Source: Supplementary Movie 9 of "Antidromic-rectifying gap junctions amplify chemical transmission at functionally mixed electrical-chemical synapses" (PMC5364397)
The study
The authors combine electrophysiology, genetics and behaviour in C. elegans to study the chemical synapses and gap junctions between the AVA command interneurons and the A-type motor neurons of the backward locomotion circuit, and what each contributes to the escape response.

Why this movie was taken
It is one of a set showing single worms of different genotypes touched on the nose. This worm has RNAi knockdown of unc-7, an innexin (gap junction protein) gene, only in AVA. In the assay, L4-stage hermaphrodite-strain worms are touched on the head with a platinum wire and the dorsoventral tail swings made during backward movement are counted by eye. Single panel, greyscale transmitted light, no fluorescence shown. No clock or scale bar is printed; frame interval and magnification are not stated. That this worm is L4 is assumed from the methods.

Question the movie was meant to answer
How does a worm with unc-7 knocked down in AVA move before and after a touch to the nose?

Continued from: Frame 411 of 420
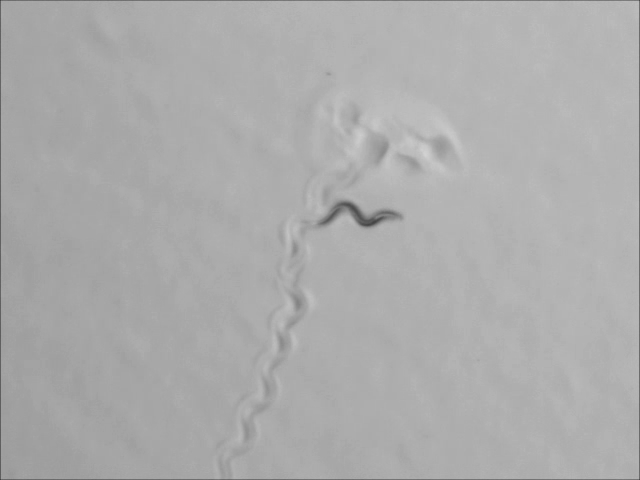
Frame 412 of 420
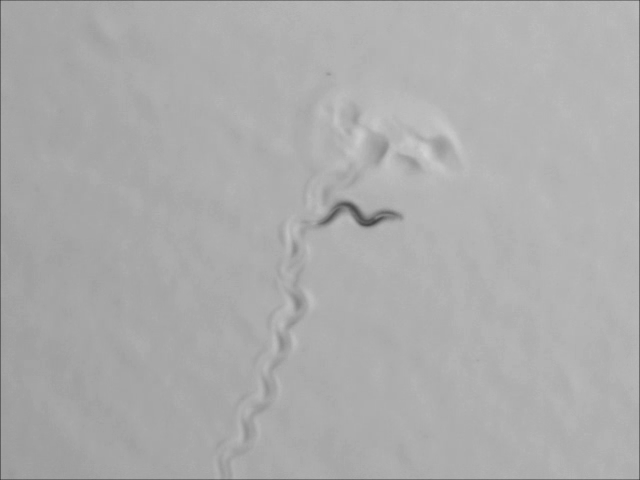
The worm shows no change because the file again holds the same picture in both frames: the tilted nose, the two body bends and the tail at the mouth of its new track necessarily stay where they were. This stillness therefore says nothing about a pause or a switch of motor state.

The bends in this picture fit body-wall muscle still contracted on the inner side of each curve under B-type drive, though a worm resting in its own groove would look no different. The nose has not withdrawn and the tail has not been pushed back, so nothing suggests that AVA is recruiting the A-type motor neurons again. The step adds no new evidence about the unc-7 knockdown.

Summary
Forward crawling uses B-type motor neurons to pass bends tailward. In other work, nose touch excites AVA, which drives A-type motor neurons through cholinergic synapses, so bends run headward and the worm backs. UNC-7/UNC-9 gap junctions also join AVA and A-type neurons but pass current only from the motor neurons back to AVA [PMC10374624]. Here AVA's unc-7 is knocked down.

The worm crawls forward with well-formed bends through frames 61–121. The wire reaches the nose, or comes very close, by frame 131. The nose withdraws by 141, and by 161 the tail has slid back into the old groove, so the whole body is backing. Retreat is fastest to 161, faster than the earlier forward crawl, then eases to about the forward pace by 171–181, slows further, and nearly stops by 241. By then the worm has backed a little under one body length, with two clear tail swings and a third beginning. AVA and A-type activity is inferred, not seen.

The neck arches during 241–261 and forward travel is clear by 281. By 371 the worm crawls on a new heading, and it continues to 412 without a second reversal.

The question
Before touch, the worm crawls forward with coordinated bends (61–121). After touch, it backs briefly, with about two or three tail swings (141–241), then turns and resumes forward crawling (261–412). The movie describes this worm's movement clearly, although contact itself is not resolved at 131.

It answers only partly what the knockdown does. Backing persists despite the knockdown, so the touch response is not abolished. The wild-type worm in the companion movie backs further: its body centre travels over one and a half body lengths, against about two thirds here. It also makes at least four tail swings. That fits a weaker or shorter response after loss of AVA's coupling, but it compares one worm with one worm, knockdown strength is unknown and touch force varies. Each picture is held for ten file frames and no true interval is given, so only relative speeds can be read.

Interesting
1. The worm changes heading by about 60 degrees after a short reversal, without a visible omega turn (241–371), whereas the wild-type worm backs longer and then closes an omega turn. In other work, short touch-evoked reversals mostly end in modest deflections and reversals of more than three body bends in omega turns [PMC3614513], so brief backing may limit the turn. I am sure of the heading change, not of its cause. Test: relate reversal length to turn angle in knockdown and control worms, and prolong AVA activity optogenetically.

2. The worm backs roughly along its own groove (161–241). The groove may guide a weakly driven tail, hiding a backward bending defect. However, the last groove bend the tail entered is visibly reshaped after it leaves, so the tail was probably pushing on the walls rather than only following them. Test: touch worms that have just been moved to smooth agar, imaging calcium in A-type neurons and muscle.

3. Retreat slows over successive stretches (161–241). If active A-type neurons normally feed current back to AVA, losing UNC-7 might let AVA drive decay sooner. The wild-type worm's backing also slows, though, so part of this is probably normal decline; confidence is low. At rest, the same junctions instead restrain reversals [PMC5780044], so the knockdown could act in either direction. Test: image AVA and A-type calcium at known frame rates after calibrated touches, with controls and AVA-specific UNC-7 rescue resistant to the RNAi.

